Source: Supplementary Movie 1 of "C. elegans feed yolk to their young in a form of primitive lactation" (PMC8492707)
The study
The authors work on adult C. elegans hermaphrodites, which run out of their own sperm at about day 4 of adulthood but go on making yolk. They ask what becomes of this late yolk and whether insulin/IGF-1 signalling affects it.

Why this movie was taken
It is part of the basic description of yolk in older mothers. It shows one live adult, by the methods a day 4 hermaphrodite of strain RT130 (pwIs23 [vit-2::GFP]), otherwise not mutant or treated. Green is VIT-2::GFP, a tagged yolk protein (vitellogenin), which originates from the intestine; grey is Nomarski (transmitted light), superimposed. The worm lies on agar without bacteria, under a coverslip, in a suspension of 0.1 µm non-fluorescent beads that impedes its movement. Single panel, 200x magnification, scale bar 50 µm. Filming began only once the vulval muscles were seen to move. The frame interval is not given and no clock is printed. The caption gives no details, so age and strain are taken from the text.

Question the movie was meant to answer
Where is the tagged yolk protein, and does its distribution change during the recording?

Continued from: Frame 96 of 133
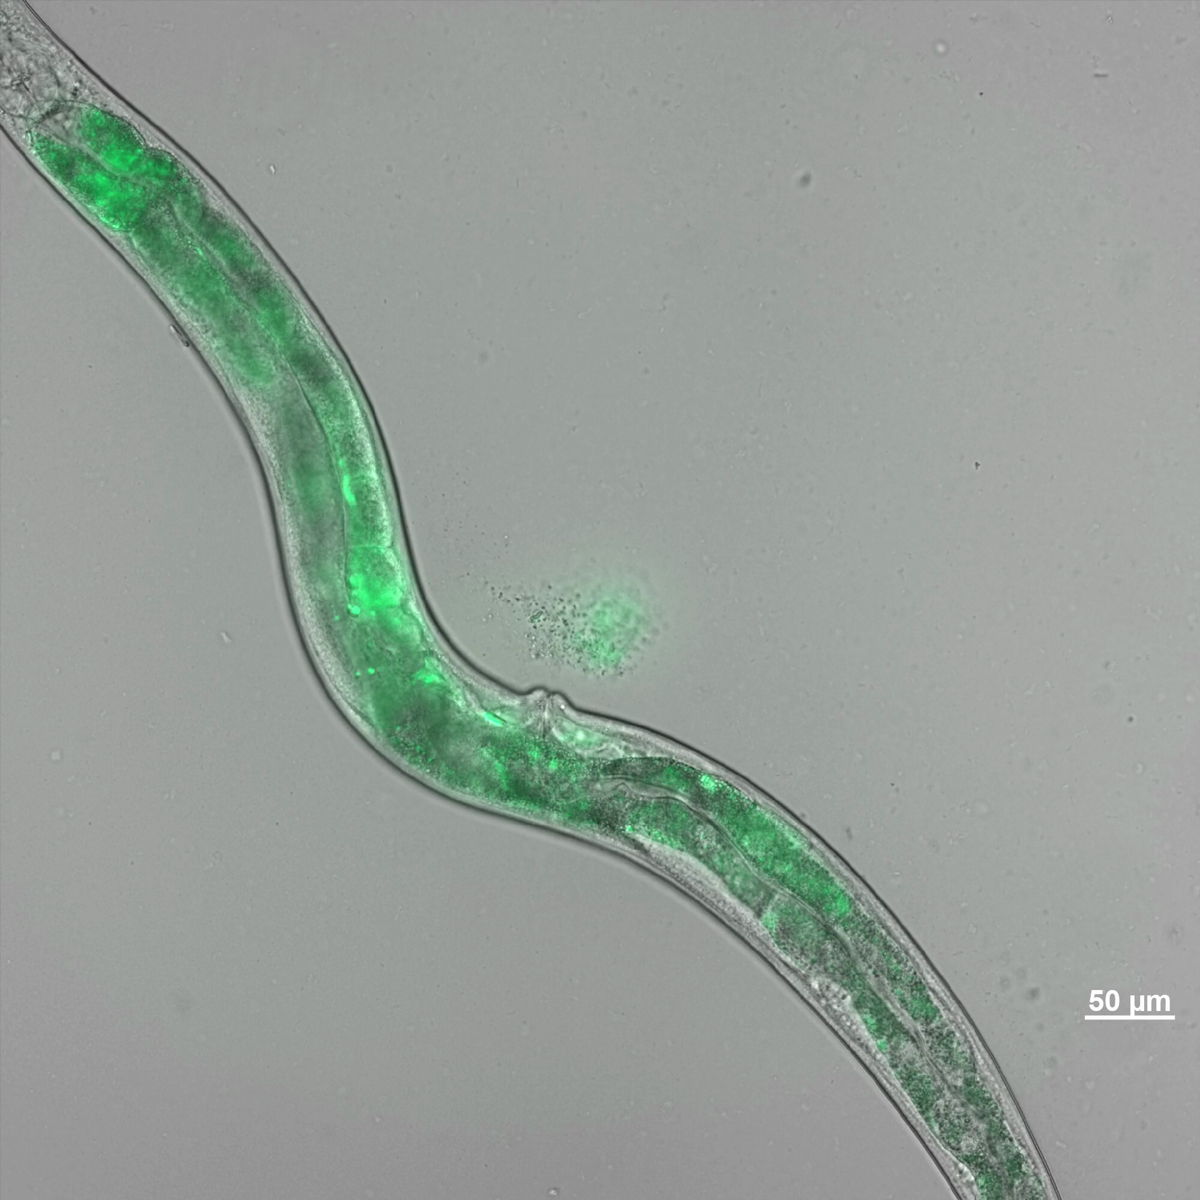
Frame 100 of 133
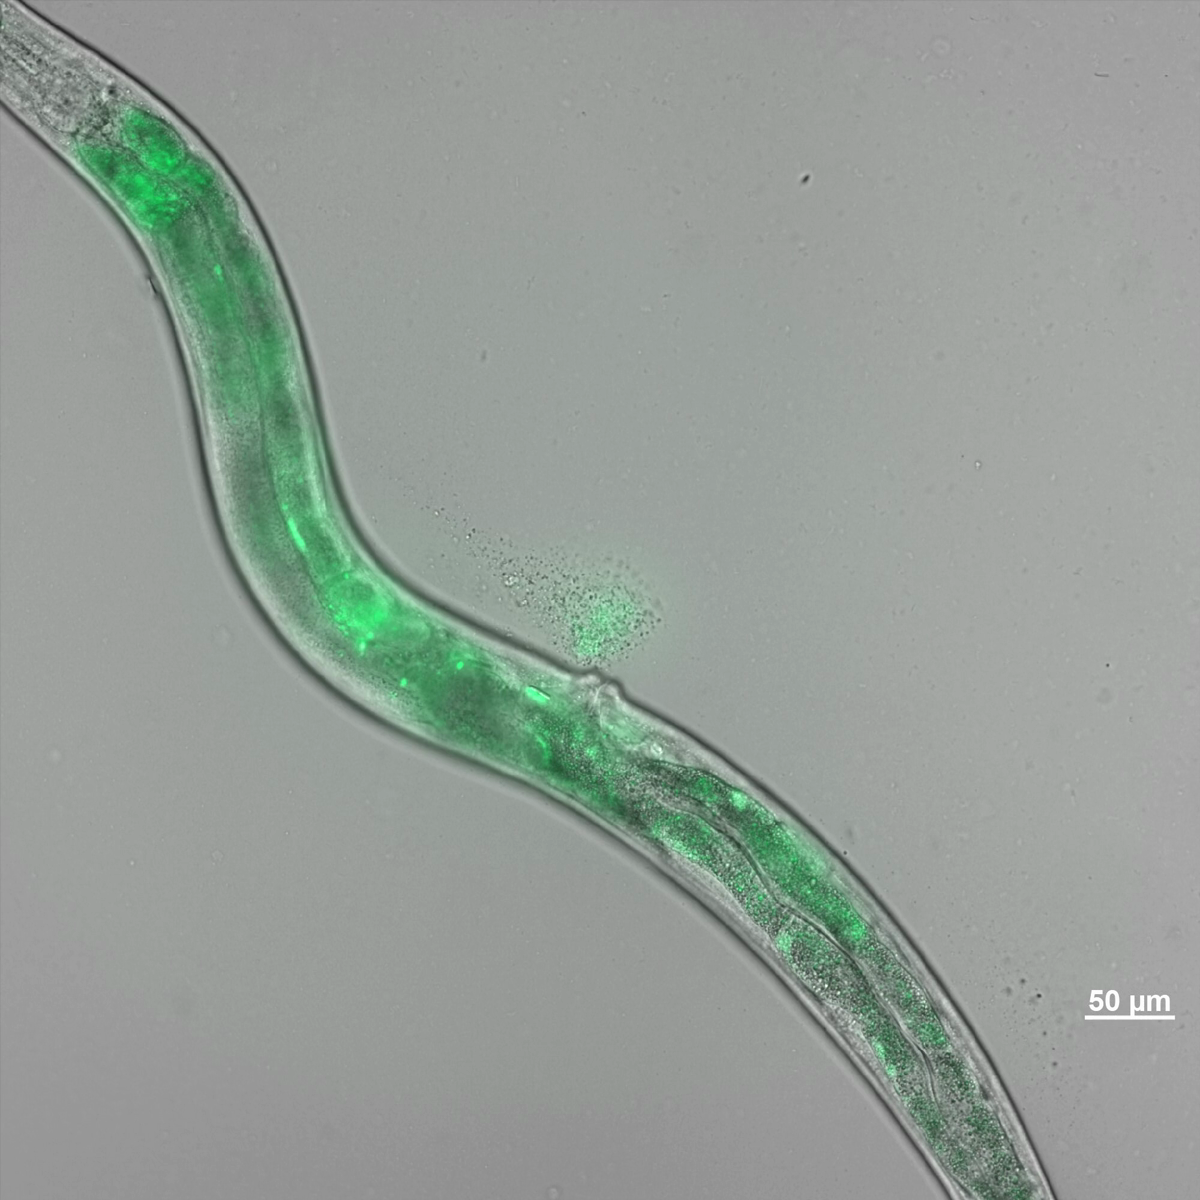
The worm is still reversing and releases no more yolk. The region behind the pharynx keeps sliding tailward, and the vulva now moves too, by roughly 30 µm. The ventral concavity travels headward from just in front of the vulva to the rounded yolk compartment, while the body at the vulva straightens. This steady rear-to-front progress makes a true reversal, driven by body-wall muscles, the best reading.

The expelled VIT-2::GFP cloud stays nearly in place as the vulva slides beneath it, so its new closeness to the lips is not a fresh discharge. In the last step, a focus change sharpens the cloud and shows fine labelled specks among the dark granules. My earlier contrast between labelled cloud and weakly labelled granules was therefore probably exaggerated by focus, although the granules trailing headward still carry little signal.

Inside, the uterine remnant stays a short sliver, without clear refilling. The gut-side streak and rounded compartment move with the tissue, again showing no visible transfer.

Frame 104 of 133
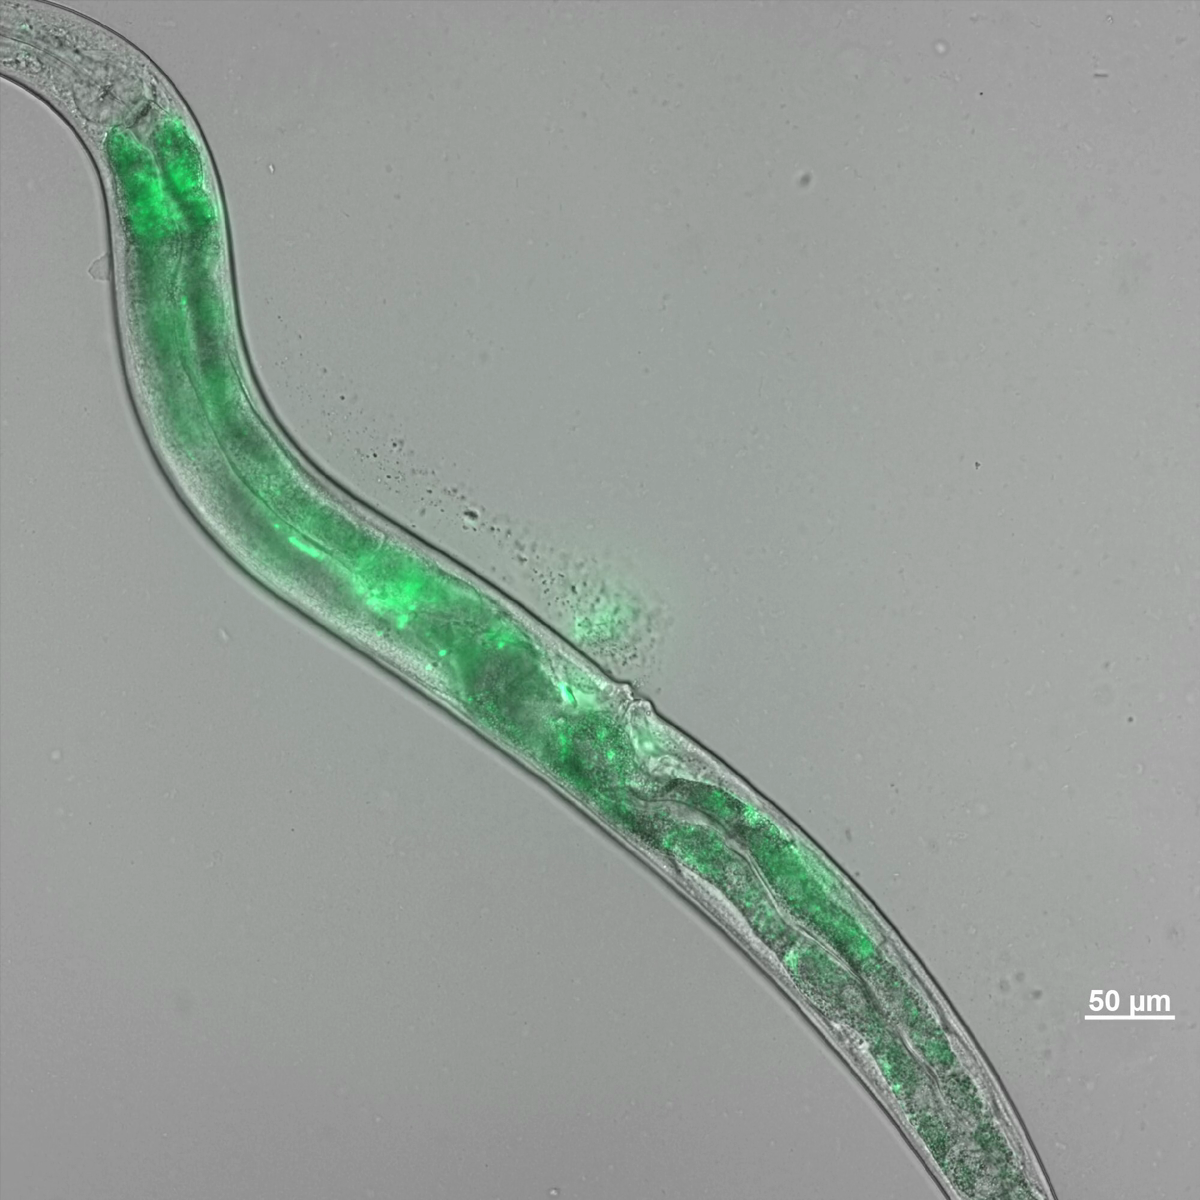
The worm is still backing up and retains its remaining yolk. The ventral concavity moves steadily headward, from the rounded yolk compartment to the anterior midbody, while the ventral side behind the pharynx bulges and the body ahead of the vulva straightens. Body-wall muscles are therefore probably still passing the reversal wave forward along the body.

The vulva slides roughly 20 µm farther tailward with its lips closed, leaving the VIT-2::GFP cloud behind. Dark granules trail farther headward along the body wall, as expected if the moving worm drags fluid, not if fresh material is emerging. The cloud's blurring in the last step comes with a focus shift into the worm, so it does not show yolk loss.

That shift reveals pale, weakly labelled areas on both sides of the vulva, probably a largely emptied uterus with residual yolk; their appearance is not evidence of refilling. The rounded compartment becomes more irregular as the bend moves off it, again fitting deformation, with no visible yolk flow toward the uterus.

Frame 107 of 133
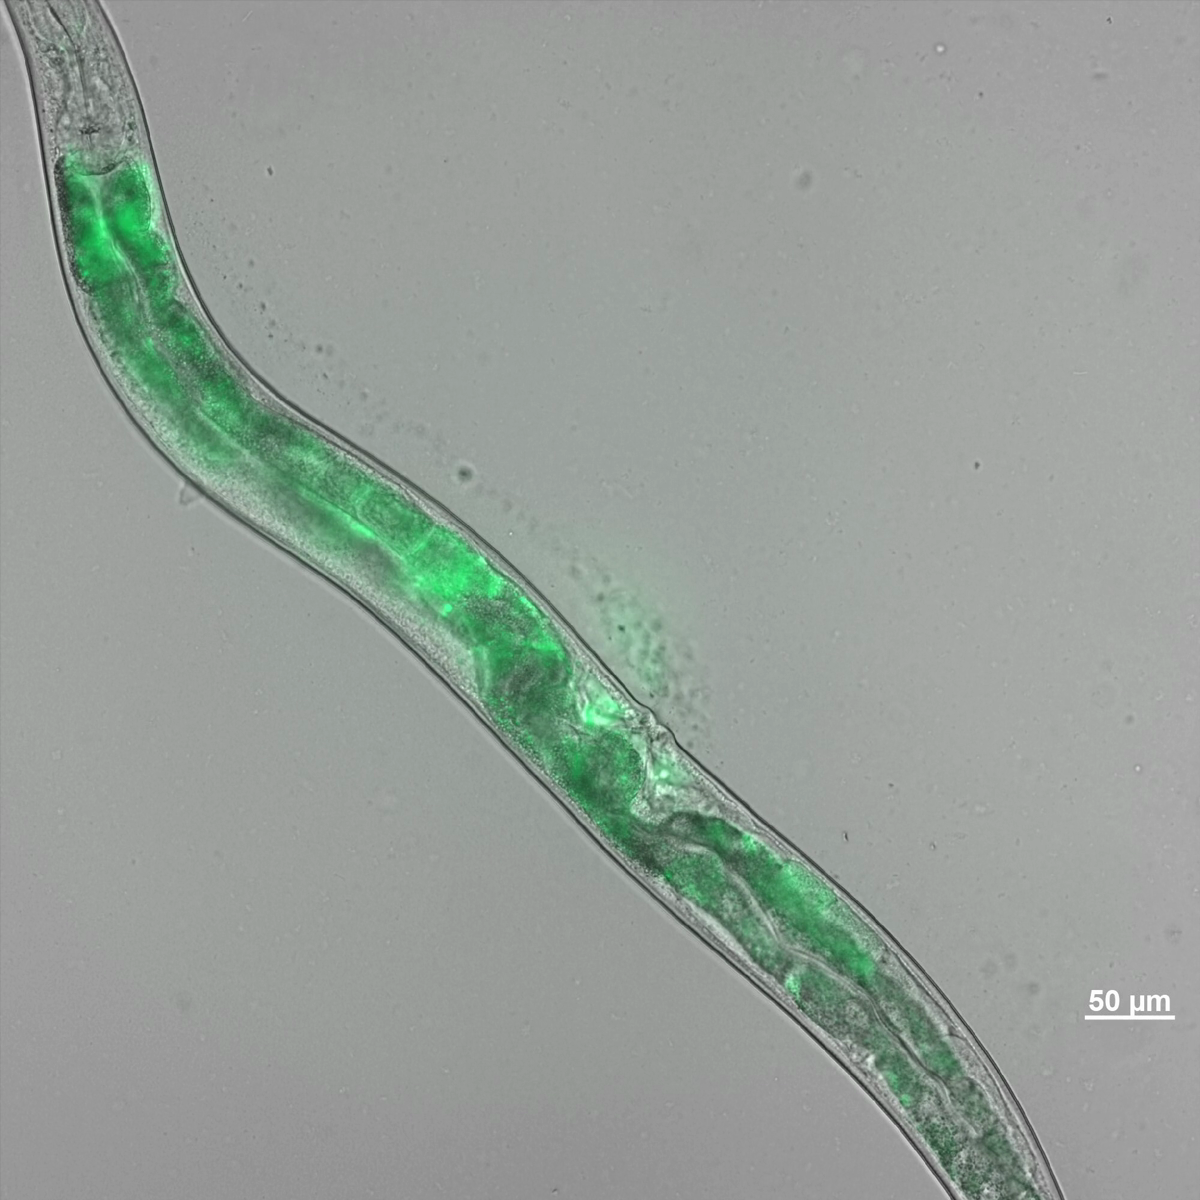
The worm is still reversing and keeps its remaining yolk inside. The front of the body slides tailward, bringing the rear of the pharynx into view. The vulva moves back roughly another 20 µm. The ventral concavity continues headward into the anterior midbody, and a gentle ventral bulge follows it near the bright yolk patch, as expected if body-wall muscles are still passing the wave from rear to front.

No new VIT-2::GFP emerges at the closed lips. The expelled cloud spreads and is shifted slightly, probably by fluid moving with the worm and the bulging body wall; its softer look owes much to focus now lying inside the animal.

That focus shows cross-walls between labelled blocks ahead of the bright patch, which modestly supports a row of yolk-filled oocytes. The gut-side streak blurs and shortens with no matching bend, so focus affects its apparent length. Just ahead of the vulva, a labelled wedge beside the old sliver now looks larger and brighter than the sliver did. It sharpens together with its surroundings, so it is probably residual uterine yolk that lay out of focus, although a little refilling cannot be excluded. Behind the vulva the uterus stays pale, with small bright droplets.

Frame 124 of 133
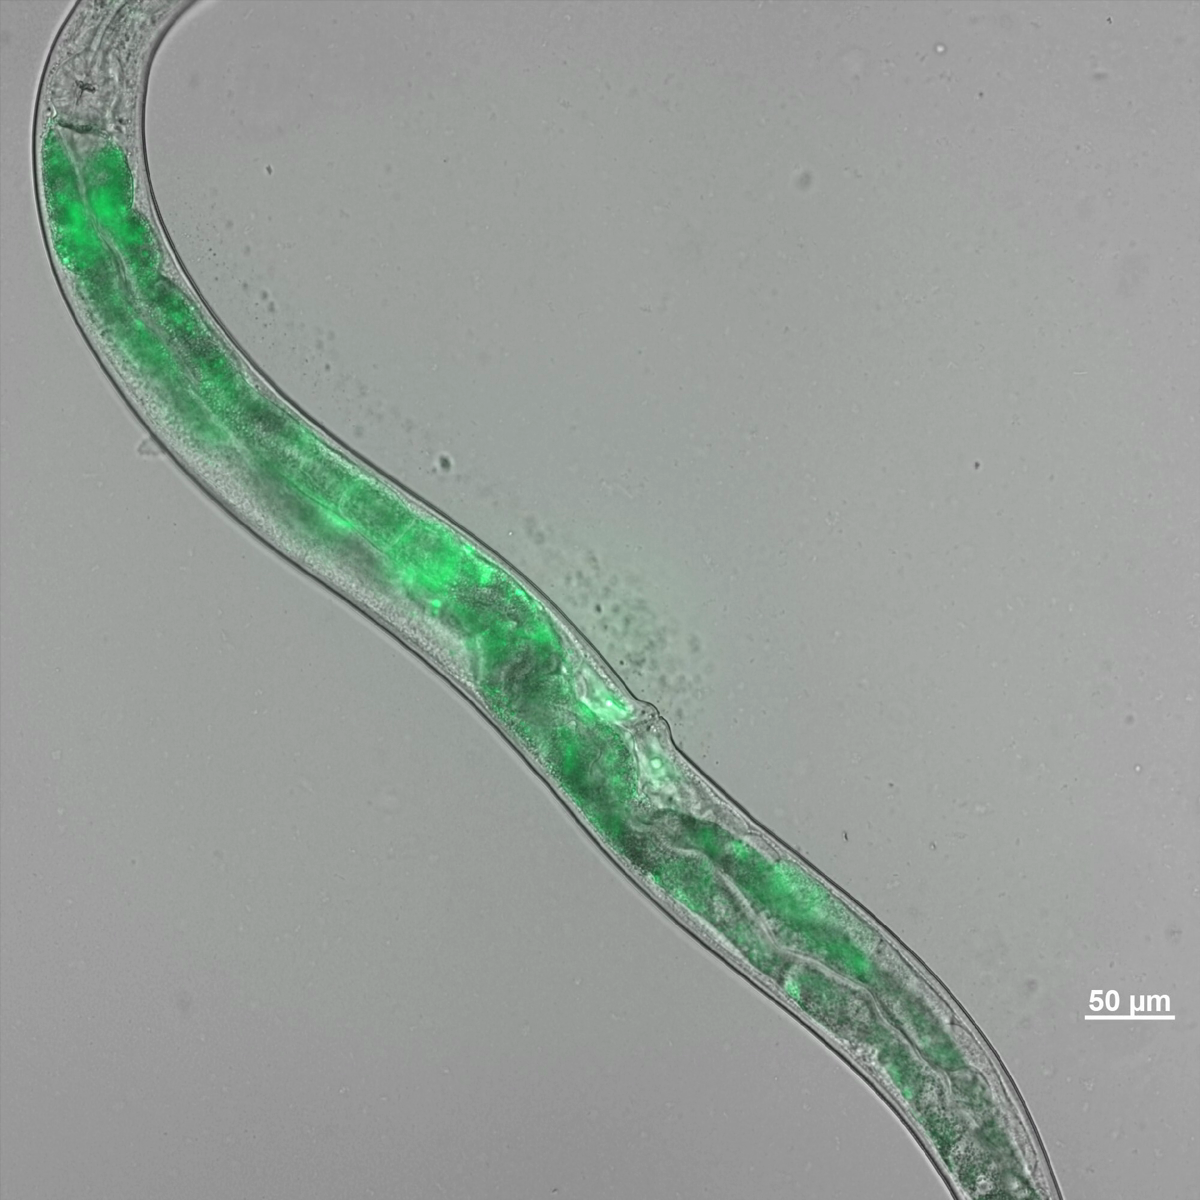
The worm has probably ended its reversal and is turning its front end ventrally while keeping its remaining yolk. The region behind the pharynx swings ventrally mostly in the first few frames, giving one long ventral concavity. The rearward slide stops, and later the first intestinal cells creep roughly 20 µm headward while the bright yolk patch and the vulva follow by only about 10 µm. Body-wall muscles are therefore probably switching back towards forward movement; in freely moving worms, reversals often end in a ventral turn, but this shallow bend cannot establish one.

The vulval lips stay closed and the expelled VIT-2::GFP fades further, with granules remaining. Its peak dims faster than its total, as expected if soluble yolk disperses, though bleaching may add. Beside the vulva the labelled area stays nearly constant, with rounded droplets behind the opening, so no progressive refilling is visible.

The gut-side streak sharpens, then dims and shortens as focus shifts, with little change in posture. I therefore gave bending too much credit for its earlier stretching. The oocyte-like blocks ahead of the bright patch keep their order.

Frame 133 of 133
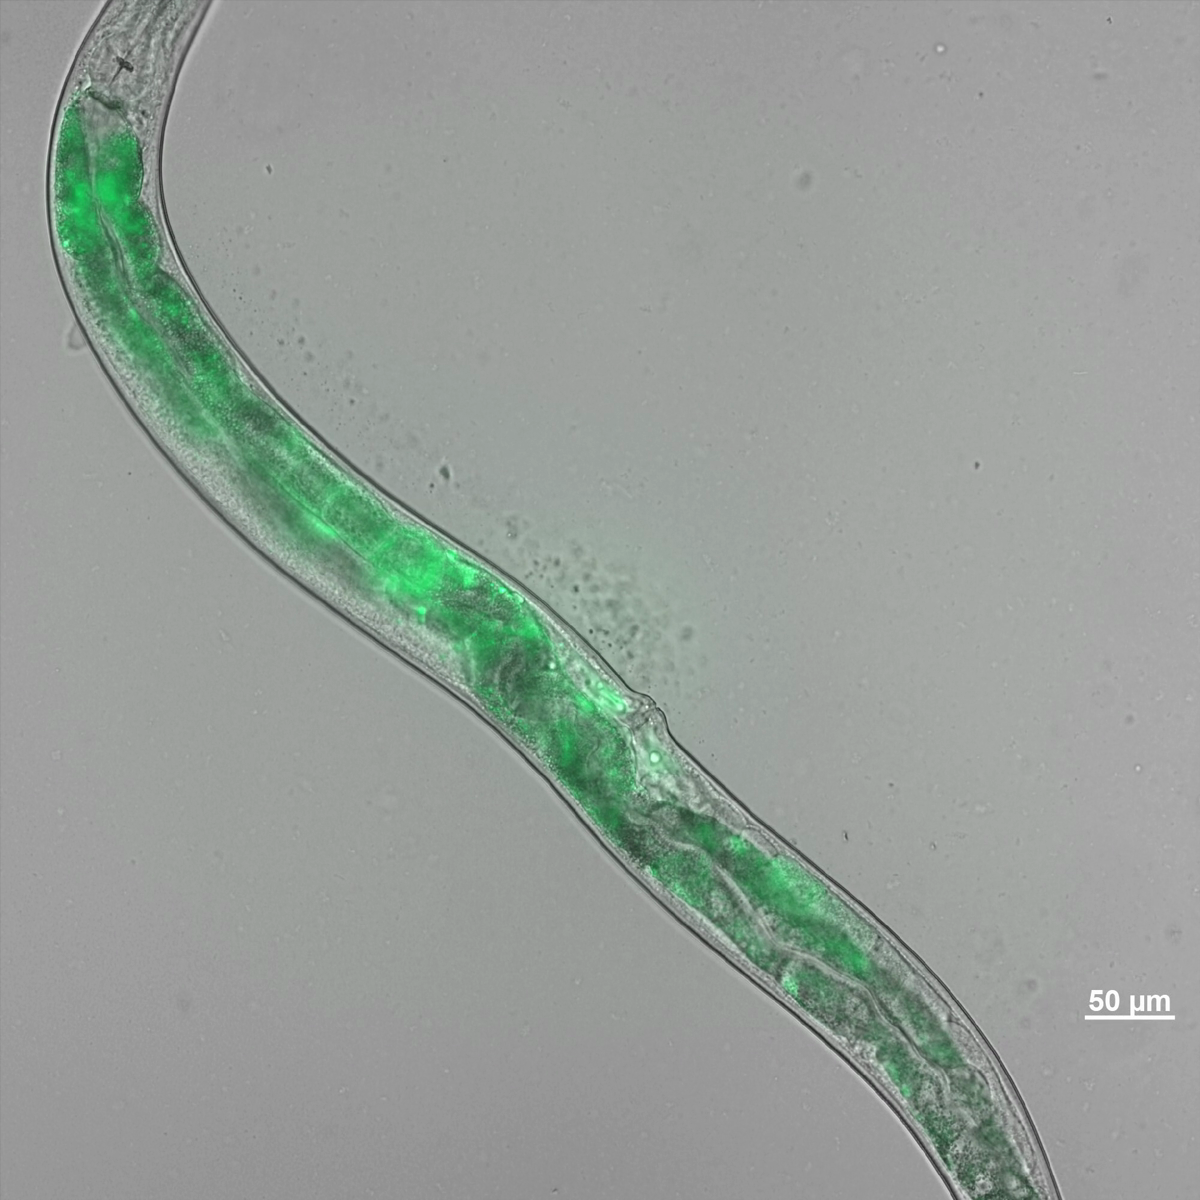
The worm is keeping its remaining yolk while the front half edges forward. The rear of the pharynx and the first intestinal cells move steadily headward, by roughly 20 µm, through a ventral bend that hardly shifts relative to the agar. The vulva barely follows. Body-wall muscles are therefore probably restarting forward crawling, which strengthens the view that the reversal has ended.

The vulval lips stay closed. The VIT-2::GFP haze outside keeps fading while granules remain and look sharper, largely through focus. Beside the vulva, the uterus holds only short remnants and small droplets, with no clear refilling. The oocyte-like blocks and bright patch keep their order.

Across the movie, the main redistribution was yolk leaving the uterus in two small puffs and one larger burst, without a visible egg. Egg-laying muscles are the probable drivers, although the coverslip could add pressure. How yolk entered the uterus, and whether anything uses it afterwards, was not shown.

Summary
In C. elegans, the intestine makes vitellogenin and secretes it into the body cavity, and oocytes take it up. This older mother also holds VIT-2::GFP in an elongated pool beside the vulva, probably in the uterus. Times are frame numbers, because the interval is unknown.

Crawling waves first reshape the yolk without moving it between compartments (frames 1–8). The worm then releases a small labelled puff through the vulva (frames 8–14) and a fainter one (frames 41–48), keeping most of the pool each time. A plume at frame 68 begins a burst of two clear pushes (frames 68–69 and 82–83), between which the pool holds steady; it is largely emptied by frame 85. No egg is visible in any release. Egg-laying muscles are the probable drivers, since body bending nearly stalled during the burst and sharp bends at other times released nothing. The worm then reverses (about frames 85–107) and edges forward by frame 133. The expelled label spreads and fades, and the uterus does not visibly refill.

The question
The movie answers clearly that the distribution changes, and partly where the protein is. VIT-2::GFP appears along the intestine, in blocks ahead of the vulva that are probably oocytes, and in the pool beside the vulva. Frames 1, 23 and 54 show that pool retained. Between frames 68 and 85 it shrinks in two steps, each matched by a gain in the labelled cloud outside. What remains looks like a sliver at frame 96 and a larger patch once focus shifts after frame 104; that patch then stays constant to frame 133, so it is probably residual yolk. Yolk therefore leaves through the vulva, and the matched loss and gain strongly support a uterine location. A single optical view cannot fully exclude nearby body cavity, and gut autofluorescence may add to the dim signal. The movie does not show how yolk reached the uterus or what becomes of it, and one worm cannot show how common this is.

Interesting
1. The worm gave two small discharges before a burst that nearly emptied the pool. Its egg-laying circuit may run without eggs, perhaps triggered by uterine stretch, which has been proposed to promote egg laying [PMC5142809]. Confidence is moderate, as the coverslip could add pressure. Imaging calcium in HSN neurons and vulval muscles alongside yolk, or silencing them, in uncompressed worms would test this.

2. The worm almost stopped during the burst (frames 69–82), moved again within a frame or two of the second push, then reversed. VC motor neurons slow locomotion during egg release [PMC5142809] and may do so for yolk. Confidence is low to moderate for the stall and low for the reversal, with a single pairing. Many tracked worms, with VC neurons silenced and vulval contraction triggered optogenetically, would show whether they are linked.

3. The labelled haze faded while granules persisted outside (frames 96–133). The discharge may contain a soluble yolk fraction and a particulate one, perhaps lipid or oocyte debris. Between frames 107 and 133 the haze's peak halved but its total fell by only about a quarter, so spreading explains much of the fading. Confidence is low to moderate, because focus shifts and bleaching contribute. Collecting the fluid, separating it by centrifugation, and testing each fraction for vitellogenin, lipid and DNA would distinguish these.

